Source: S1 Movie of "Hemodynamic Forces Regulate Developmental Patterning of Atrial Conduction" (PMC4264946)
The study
The authors ask how electrical conduction through the atria of the embryonic chick heart is patterned during development. They optically map hearts at several stages, examine gene expression and cell proliferation, and alter the mechanical load on the atria.

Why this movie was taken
It is the earliest stage in a descriptive series (HH Stages 18, 24 and 29). It shows an unmanipulated HH Stage 18 heart, viewed onto the superior surface of the atria, stained with the voltage-sensitive dye Di-4-ANEPPS, in solution containing cytochalasin-D (used to suppress contraction), at about 37.7 °C. The single panel has a greyscale image of the tissue with a green overlay. The data are the first derivative of the voltage signal (dV/dT), so green marks where voltage is changing fastest in that frame, not a labelled cell type. Small isolated green specks may be noise. The frames are labelled 'dF' with a clock running from 0.00 to 20.00 ms; mapping was recorded at about 0.3 ms per image, but the movie's frame step may differ. No scale bar; orientation is not labelled.

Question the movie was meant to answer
Where does electrical activation appear on the atria at this stage, and by what route, with what timing and how evenly does it spread?

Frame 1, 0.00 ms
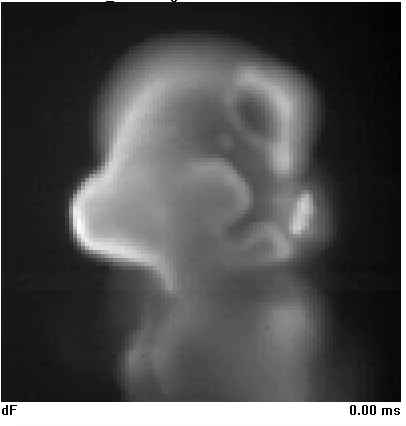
The atrial myocardium is electrically quiet at the start of the clock: no region carries the dV/dT overlay, so no upstroke is detectable anywhere in view. That fits the interval between beats, although slow pacemaker depolarization could be under way, since a derivative display favours fast change.

This is a chick heart at about three days, a looped tube whose atrium is still largely a common chamber with right and left sides beginning to balloon out. The broad, smooth-walled lobe and the smaller folded structures across from it are probably atrial wall and adjoining inflow or outflow segments, but without labelled orientation I cannot assign right and left.

From other work, pacemaker activity at this age arises in the sinus venosus region. Each myocyte fires as inward current depolarizes it, then passes current through gap junctions to its neighbours, so excitation crosses the atrium before slowing in the atrioventricular canal. The thin wall could conduct as a uniform sheet or already favour certain routes.

Di-4-ANEPPS in the membranes reports this voltage, and cytochalasin-D disrupts actin so that contraction does not masquerade as it. The coming frames test where activation first appears, and whether it spreads evenly or along preferred paths.

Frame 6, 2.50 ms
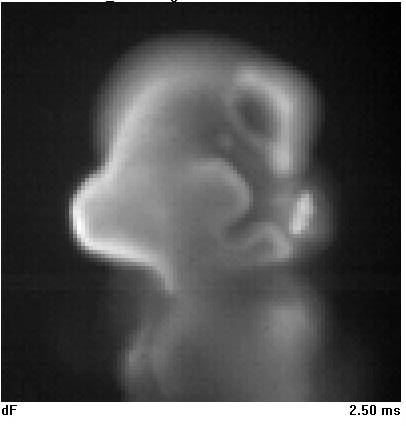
The atrial myocardium stays electrically quiet through the first 2.5 ms: no region reaches an upstroke fast enough to register as dV/dT. So no detectable wavefront has entered the visible atrial surface yet. The tissue image is a single still behind the overlay, so its steady outline cannot show whether contraction is suppressed.

This silence does not mean that nothing is happening. Pacemaker cells in the sinus venosus region may already be depolarizing, but their slow diastolic drift and, from work on other pacemaker tissue, their comparatively gentle upstroke would give a small derivative, and a small or deep group of cells would add little signal. The first overlay to appear may therefore mark where fast atrial excitation breaks through to this surface rather than the pacemaker itself.

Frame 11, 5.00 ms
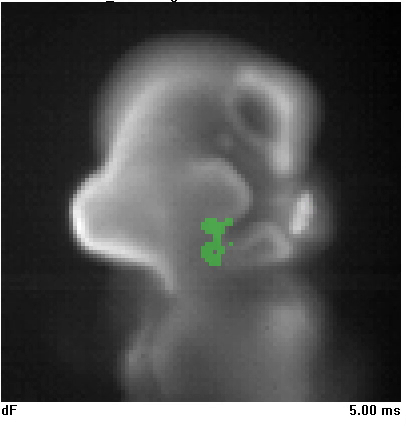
The first fast upstroke has now reached the visible surface. A small group of myocytes fires at the base of the cleft between the central rounded lobe and the small fold beside it, while the broad lobe stays quiet. dV/dT is absent there through 3.50 ms, appears as one tiny spot at 4.00 ms, is joined by a second patch farther from the central lobe at 4.50 ms, and becomes one nearly continuous area by 5.00 ms. Growth around the same spot argues against noise, whereas a brief isolated speck across the heart at 3.50 ms does not recur and probably is noise.

Within these cells, inward current, probably carried by sodium and calcium channels, has outpaced the drain of charge into resting neighbours through gap junctions. The patches probably belong to one small region firing almost together, with weaker parts crossing the display threshold later, though two nearby breakthroughs are possible.

The site could be where sinus venosus excitation enters the atrium, but the unlabelled anatomy cannot confirm that, and the pacemaker may lie deeper. One millisecond of local growth does not yet reveal a preferred route.

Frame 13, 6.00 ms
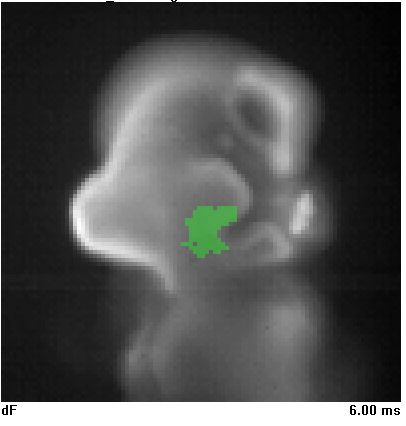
Excitation is now spreading from the entry site into neighbouring atrial myocardium. Over 1 ms, the region of rapid dV/dT fills in and widens, extending into the base of the central rounded lobe and toward the still-quiet broad lobe. The newly recruited myocytes are probably being brought to threshold by gap-junction current from cells that fired first, then adding inward current of their own.

The two earlier patches have fused into one area, which favours a single activating region, although closely spaced breakthroughs could also merge this way. At the end farthest from the central lobe, the first-active margin has dropped out slightly, probably because those cells have passed their steepest upstroke. Most of the original site still shows dV/dT, so upstrokes there outlast a single frame or differ in timing through the wall.

The advance is lopsided, and the cleft and most of the small fold remain quiet. Tissue shape could explain this as well as a preferred conduction route.

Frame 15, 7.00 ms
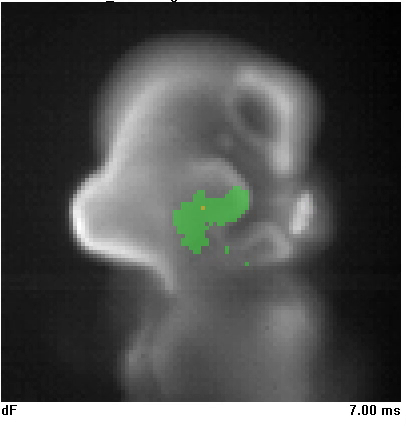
Excitation is becoming a travelling wavefront: atrial myocytes ahead are beginning their upstrokes while those near the entry site finish theirs. By 7.00 ms rapid dV/dT has climbed the cleft-facing edge of the central lobe and pushed further toward the broad lobe. Behind it, the tissue beside the small fold first separates from the main patch, then falls mostly silent. These cells have probably passed into the plateau, where voltage is high but changing little, so lost overlay need not mean repolarization.

The active region now bends around its origin, as expected if current from early cells recruits neighbours in several directions. Its leading edge is uneven, with two forward bulges and a lagging stretch between them. Faster conduction along the lobe's edge could explain this, but so could wall curvature seen in projection or weaker signal between the bulges. The remaining specks near the small fold may be late upstrokes or noise. Most of the broad lobe has yet to fire.

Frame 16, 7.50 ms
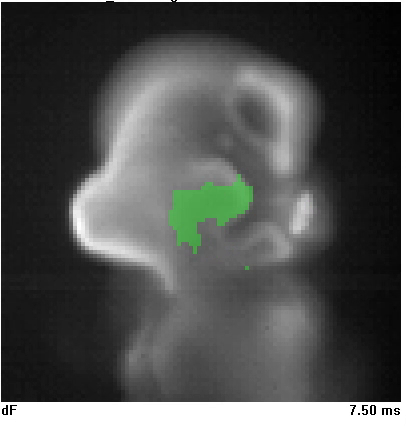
The wavefront is moving deeper into the central lobe and becoming more even. In 0.5 ms the lagging stretch between the two forward bulges largely catches up, and the shoulder facing the broad lobe fills in. This weakens the idea that the lobe's edge is a distinctly faster route, although a narrow tip there still leads. Early-firing cells probably supply gap-junction current sideways as well as forward, helping late neighbours reach threshold and smoothing the front.

Excitation advances less directly toward the broad lobe than into the central lobe. That could reflect slower conduction, weaker local current or foreshortening of a curved wall.

Behind the front, the inner margin around the entry site goes silent and the limb at the base of the broad lobe thins from that side, so those myocytes have probably finished their steepest upstroke. The limb's far tip does not advance. Only an isolated speck remains near the small fold, favouring noise over continuing activation there.

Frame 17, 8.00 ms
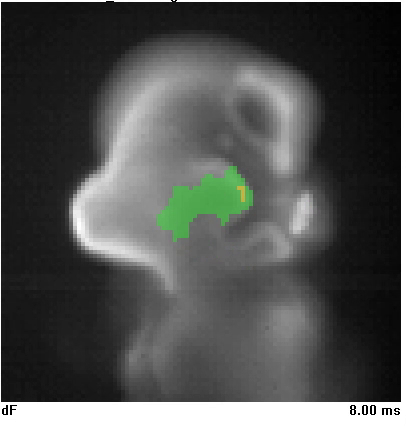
The wavefront now runs from the cleft-facing edge of the central lobe into the near side of the broad lobe, with myocytes recruited at both ends. In 0.5 ms the leading tip on the central lobe widens and climbs, while the shoulder facing the broad lobe pushes outward at least as far. This weakens my earlier suggestion that conduction toward the broad lobe is slower. Advance is smallest between these places, so the front remains somewhat uneven.

The trailing side keeps clearing: the silent bay around the entry site deepens and the limb at the base of the broad lobe shortens, as those cells finish their upstrokes. The band therefore shifts more than it grows. The lone speck is gone, consistent with noise.

A few pixels near the central lobe's cleft-facing edge reach a second overlay level, probably a higher dV/dT. Those myocytes may carry denser inward current or fire more synchronously, but a wall seen edge-on would also add signal.

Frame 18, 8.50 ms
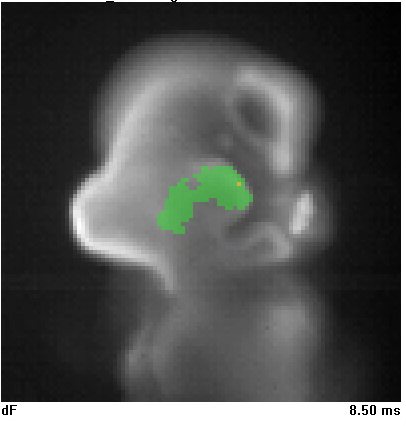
The wavefront is turning into a narrow arch that runs from the central lobe into the near side of the broad lobe, as early-firing myocytes drop out behind it nearly twice as fast as new ones are recruited ahead. In 0.5 ms, cells beside the narrow leading tip fire, so activation now reaches the central lobe's bright far rim along a broad front. This again suggests that sideways gap-junction current evens out a local lead. The shoulder facing the broad lobe advances on its upper part, but the rest of that limb, including its far end, barely moves.

Between these two parts, a small stretch stays silent and forms a notch with cells active around it. Those myocytes may be weakly coupled or slower to fire, though their dV/dT may simply fall below threshold.

The silent bay around the entry site deepens, as expected if those cells have entered the plateau. The second overlay level shrinks to a point and sits nearer the crest, so it shows no lasting high-current group at its first position.

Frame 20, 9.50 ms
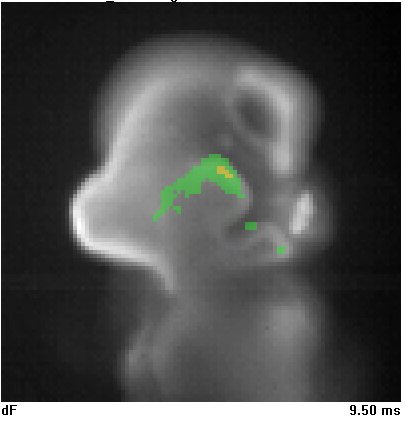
The wavefront is crossing the central lobe's far rim, but on the side facing the broad lobe it has almost stopped, and its limb there thins and begins to break up. In 1 ms the crest passes beyond the bright rim, so that edge is probably a fold in coupled myocardium, not an electrical border. The silent notch has nearly filled by 9.00 ms, so those myocytes fired slightly late and were not blocked.

Along the broad-lobe limb, cells finish their upstrokes faster than new ones join, and the outer margin through its lower part gains very little. Fewer cells firing together could supply less gap-junction current to a large resting wall, slowing recruitment there, and poor coupling along a junction would do the same. Alternatively, a gentler upstroke or weaker signal could leave the front below threshold, or the wall could dip into a groove and hide part of the path.

The second overlay level grows again and shifts with the crest, so it probably marks the steepest part of the moving upstroke, not a fixed group of cells, though rim curvature could contribute. Two new isolated specks, in the cleft and on the small fold, could be noise or separate local activation.

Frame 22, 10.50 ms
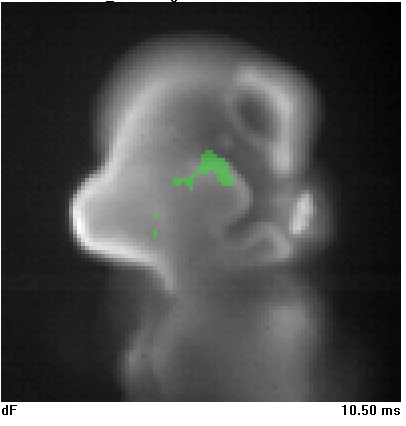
The wavefront is fading and nearly stalling rather than travelling on. Over 1 ms more myocytes finish their steep upstroke than join, and the crest gains only a narrow tip beyond the central lobe's far rim. Behind it, cells along the cleft-facing edge fall silent, probably entering the plateau. The limb in the broad lobe breaks into fragments by 10.00 ms and then a few specks, the lowest slightly beyond its earlier end, so weak activation may persist there.

The second overlay level shrinks to one pixel and disappears, so peak dV/dT at the crest has probably dropped. Fewer firing cells feeding a large resting wall through gap junctions could slow the upstroke, as could lower inward current. A wall curving away, or weaker dye signal, would look the same, so conduction may continue below threshold and block is not shown.

The specks in the cleft and on the small fold vanish by 10.00 ms, favouring noise.

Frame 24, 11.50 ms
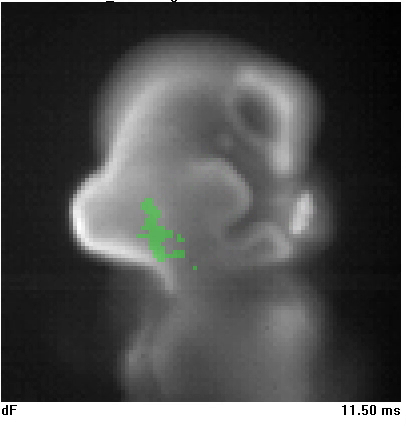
Excitation has shifted to the broad lobe: a band of its myocytes now fires between the lobe's middle and its margin nearest the trunk-like tissue, while the central lobe goes silent. At 11.00 ms the crest shrinks to a thin strip along the rim, and by 11.50 ms it is gone, having advanced no further. Those cells have probably reached the plateau, but the tissue beyond them never showed a detectable upstroke.

The lower specks I read as possible weak activation were real: they grow into a branched line, then a continuous band reaching the lobe's margin. The stall on this side was therefore a pause, with almost no advance from 8.00 to 10.00 ms and then renewed spread at about the earlier pace. Some of the firing cells, along the border with the central lobe, had already shown steep dV/dT before 10.50 ms and gone quiet. A myocyte still depolarized cannot fire anew so soon, so this could be a two-step upstroke, first driven passively by the central lobe and then completed as the broad lobe fires, as expected across a weakly coupled junction. Overlapping wall layers firing at different times would look the same.

Activation probably persisted below threshold, though a separate breakthrough from the deeper wall remains possible, because silent tissue separates the band from the last central-lobe activity. Most of the upper broad lobe has still shown no overlay.

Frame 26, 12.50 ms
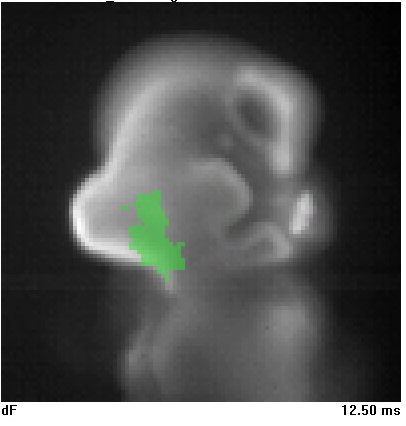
Excitation is consolidating in the broad lobe: the ragged band becomes a nearly continuous front from mid-lobe to the margin, as gaps fill by 12.00 ms and the band thickens by 12.50 ms. Late myocytes probably reach threshold once surrounded by firing neighbours, whose gap-junction current no longer drains into so much resting tissue.

The front edges toward the lobe's free tip and wraps over its lower margin onto the adjoining ridge, while the upper end creeps along the wall. Two small points ahead of it may be early upstrokes or noise.

Unlike the earlier wave, the band grows more than it shifts. The side nearest the central lobe barely clears, and more of the narrow border strip that fired in the first phase is active again. Depolarization there therefore comes in two steps, or two wall layers overlap in the view. Either reading places a delay at this border, and a deeper breakthrough is still possible, though delayed threshold crossing in one continuous wave would look similar. The free tip and upper broad lobe remain silent.

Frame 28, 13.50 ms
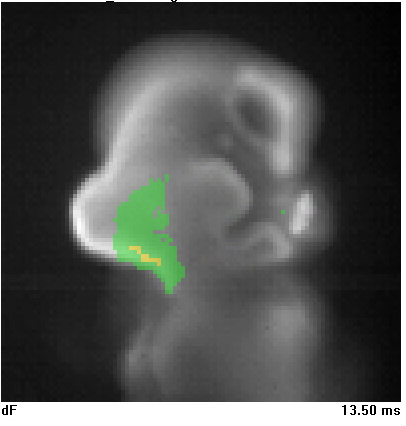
Excitation is now sweeping through the broad lobe as a wide wavefront, with myocytes joining toward the free tip and up the wall. The front facing the tip advances in both half milliseconds, farther in the first, and its upper end climbs mainly in the second. The two points ahead of it at 12.50 ms are absorbed by 13.00 ms, so they were probably early upstrokes rather than noise.

The side nearest the central lobe stays put until 13.00 ms, then develops holes and loses its lower shoulder as the first of those cells pass their steepest upstroke. The band is starting to travel rather than just grow. Activation on the adjoining ridge extends very little after 13.00 ms.

A strip along the lower margin reaches the second overlay level, so dV/dT probably peaks as more cells fire together. Like the central lobe's crest, it lies by a bright rim, where edge-on wall could add signal. The lone speck across the heart, beyond the small fold, is probably noise.

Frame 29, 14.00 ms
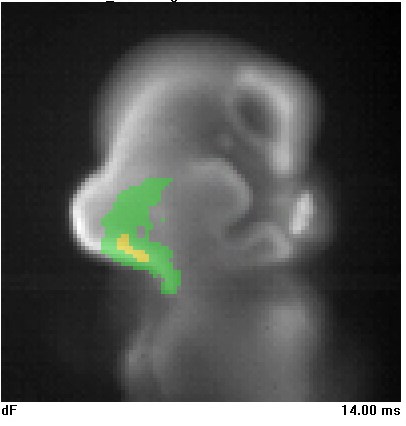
The wave in the broad lobe is now clearly travelling: myocytes fire ahead of it toward the free tip while those behind finish their upstrokes. In 0.5 ms the tip-facing front takes another step, and the side nearest the central lobe clears by at least as much through mid-lobe, where the earlier holes open into a silent bay. Those cells have probably entered the plateau. This directional travel fits cell-to-cell spread through gap junctions, although a deeper breakthrough could still have started it.

The ends clear less. The upper end fills in but barely climbs, and activation on the adjoining ridge widens slightly at its far end without extending. Upstrokes on the ridge may be slower, or overlapping wall layers may fire at different times.

The second overlay level enlarges and moves with the front, supporting a travelling peak in dV/dT over a fixed bright-rim effect, though it still follows the lower margin. The speck near the small fold is gone, consistent with noise.

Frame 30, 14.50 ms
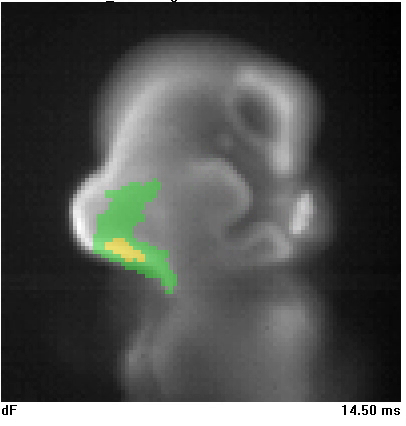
The wavefront is closing on the broad lobe's outer wall, and its myocytes now finish their upstrokes faster than new ones join. Through mid-lobe, the side nearest the central lobe clears by more than the tip-facing side advances, and the last holes and speck there go silent, so the band narrows. The tip-facing front keeps moving, by about two-thirds of its previous step, which is within the unevenness of this coarse display and does not indicate slowing.

The largest gain is at the upper shoulder, where new myocytes fire toward the outer wall. The upper end does not climb further and thins from behind, so excitation here heads outward across the pouch, and most of the upper broad lobe remains silent.

Activation on the adjoining ridge narrows from its inner side without extending, so its upstrokes are ending there too, only later than mid-lobe. The second overlay level again grows and shifts toward the tip, so peak dV/dT travels with the front. That could reflect reduced gap-junction loading as less resting tissue remains ahead, though edge-on wall could add signal.

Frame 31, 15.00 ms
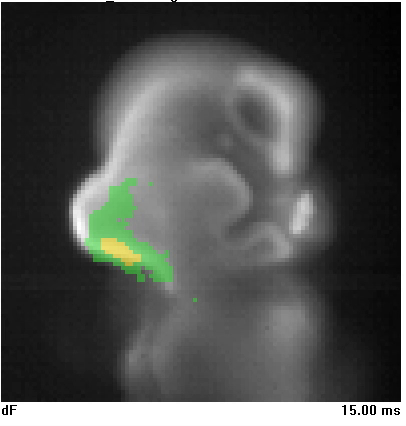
The wavefront is pressing into the broad lobe's outer wall and free tip, while the myocytes it crossed earlier complete their upstrokes. In 0.5 ms the tip-facing front advances about as far as in the previous half millisecond, so conduction through mid-lobe is steady. The largest loss is at the upper end, on the side nearest the central lobe, where only a lone point remains. Those cells have probably entered the plateau. The upper end has not climbed further, which supports outward spread across the pouch.

Activation on the adjoining ridge withdraws slightly from its far end and breaks up along its outer margin, so upstrokes there are ending without recruiting tissue beyond. A new speck past the ridge is isolated, so it is probably noise.

The second overlay level still grows, but more slowly, and shifts slightly toward the tip. Peak dV/dT is therefore travelling with the front, as its recruitment of cells begins to be balanced by their loss.

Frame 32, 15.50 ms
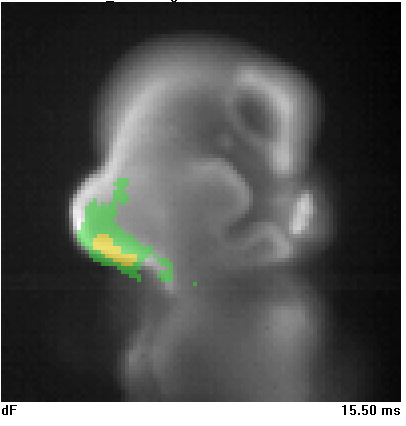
Excitation is reaching the broad lobe's outer rim as the myocytes behind it finish their upstrokes. In 0.5 ms the tip-facing front takes another step onto the bright free edge, while the mid-lobe cells nearest the central lobe fall silent. The active region therefore gathers into the tip, as expected when gap-junction current recruits the last resting cells.

The upper end shrinks to a narrow strand joined to the shoulder, which advances outward beside it. Cells between the strand and rim lose dV/dT, so it may be a slower or later-firing remnant, or a signal close to threshold.

The adjoining ridge clears between its far end and the lobe, leaving only a thin link. After its slight withdrawal, the far end now holds, so cells there keep a steep dV/dT longer than those in between, perhaps because their upstrokes are slower or wall layers overlap.

The second overlay level shifts tipward again and reaches its largest extent so far, so peak dV/dT is still travelling and more cells share it. The speck past the ridge jumps position, favouring noise.

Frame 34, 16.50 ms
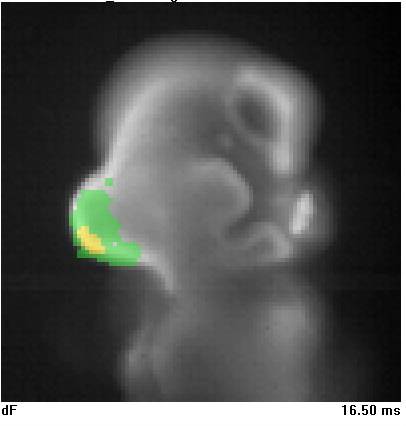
The last resting myocytes of the broad lobe's pouch are being recruited at its outer rim. Over 1 ms the front covers more of the bright free edge and fills the shoulder along the outer wall. With little resting tissue ahead, gap-junction current has few cells left to excite, so this looks like the end of the route rather than block.

The narrow upper strand detaches by 16.00 ms, then shrinks to a small patch nearer the outer wall. That outward shift favours weak but travelling excitation over a stationary late remnant.

The adjoining ridge falls to a speck and then silence, with no detected activation beyond it. The lower limb also retracts toward the tip, while the inner edge of the main patch barely clears, so upstrokes there may overlap in time or through the wall.

The second overlay level reaches the rim but shrinks, so fewer cells remain at peak dV/dT.

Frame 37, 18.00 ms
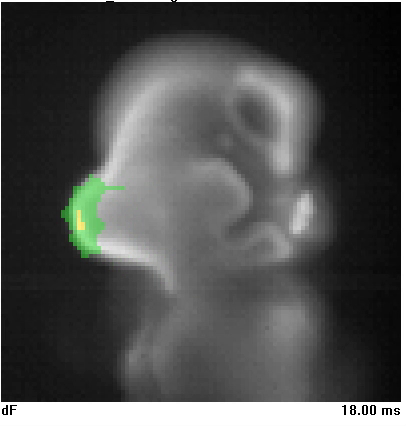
Excitation is narrowing to a crescent along the outermost wall of the broad lobe's pouch, where late myocytes are still firing as those behind them pass into the plateau. Over 1.5 ms the inner edge, which had barely cleared, retreats outward and the lower limb breaks up and disappears by 17.50 ms. The rim now has little resting tissue left to load it.

The detached upper patch is reached by the main front at 17.00 ms, which supports weak activation continuous with the wave. From there the upper end scarcely moves, stopping near the waist where the pouch meets the silent dome. The dome I called upper broad lobe may therefore be a separate segment, perhaps ventricle awaiting atrioventricular delay, although weak signal could also hide activation.

The second overlay level slides along the rim and shrinks, so fewer cells remain at peak dV/dT. Overlay beyond the rim is probably blurred light, and the thin one-frame strand at 18.00 ms may be noise.

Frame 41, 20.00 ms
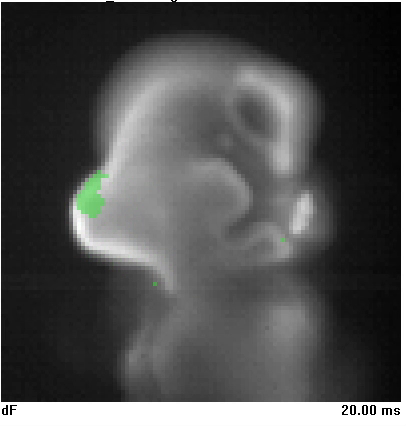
Excitation is ending at the pouch's upper shoulder, beside the waist. The lower rim falls silent first and the trailing edge sweeps along the rim toward the waist, quickly until 19.50 ms and then hardly at all. Those lower myocytes have probably entered the plateau, while shoulder cells, reached last or with slower upstrokes, are still depolarizing.

The second overlay level shifts the same way, shrinks to a point and is gone by 19.00 ms, so peak dV/dT falls as few cells remain to fire together. The upper end gains very little by 20.00 ms, and the dome shows no activation beyond one passing speck at 19.50 ms. In early chick hearts the atrioventricular canal holds the impulse for about 70 ms (PMC5715694), so a ventricle would still be silent on this 20 ms clock. The dome's silence fits that but does not prove it. The strand has vanished and new specks are isolated, favouring noise.

Detected activation has thus lasted at least 16 ms, from the cleft through the central lobe to the broad lobe's pouch, with a pause and a twice-active strip at the border between lobes, and the shoulder is still active when the clock stops.

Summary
Atrial myocytes fire by inward current and probably recruit neighbours through gap junctions, so excitation crosses the wall as a moving band of steep upstrokes. It first appears at 4.00 ms as a spot at the base of the cleft, and by 5.00 ms separate patches there have nearly fused. The front then spreads through the central lobe and to the near side of the broad lobe (7.50–8.50 ms), while cells behind fall silent, probably on entering the plateau. Toward the broad lobe it all but stops from 8.00 to 10.00 ms, then weakens and fragments. A few specks there grow into a band by 11.50 ms, as activity in the central lobe ends. A narrow strip along the border between the lobes is active twice. The band first thickens, then travels through the pouch from about 13.50 ms, reaching the outer rim by 15.50–16.50 ms. At 20.00 ms only the upper shoulder by the waist still fires. The dome above shows no sustained upstroke.

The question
This movie answers the question partly. Detected activation begins at the cleft beside the central lobe (4.00–5.00 ms), crosses that lobe (7.50 ms), appears as a band in the broad lobe (11.50 ms), sweeps its pouch (14.50 ms) and remains at the shoulder at 20.00 ms, at least 16 ms after onset. It advances mostly as broad fronts, and no narrow, consistently faster track is evident. The main unevenness is the pause at the border, where the projected front moves several times more slowly than before or after. In the companion stage 24 movie an arch also spreads both ways from a site near the trunk-like tissue, and a weak signal bridges two stronger lobes, which favours one continuous wave here too. The stage 29 caption names right atrial bundles, so if the view is the same, the earlier central lobe is probably right-sided and the pouch left-sided. Orientation remains unlabelled, and without a scale bar velocity cannot be measured.

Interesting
1. Activation pauses between the lobes (8.00–10.00 ms), and the border strip depolarizes in two phases, typically about 2.5 ms apart (11.00–13.50 ms). A weakly coupled junction or current mismatch could cause this, as could overlapping wall layers, a hidden groove or deeper entry. The pause and double activity are clear, their cause uncertain. Raw voltage traces, a lower threshold and connexin staining across the border would help.

2. The highest dV/dT level travels with the front, in the central lobe (about 8.00–10.00 ms) and then the pouch (13.50–18.50 ms, largest at 15.50 ms). Travel is fairly certain, but its favouring of bright rims could mean denser inward current or edge-on wall. Amplitude-normalised upstrokes, tilted views and sodium or calcium channel block could separate these.

3. The last activity lingers at the waist and the dome stays silent (19.50–20.00 ms). This may mark entry to the slow atrioventricular canal, or simply the atrium's last-reached wall. Early chick atrioventricular delay is about 70 ms (PMC5715694), so this recording is too short to tell. Longer recordings, with atrial and ventricular myosin staining of the same heart, would test whether the dome fires later.

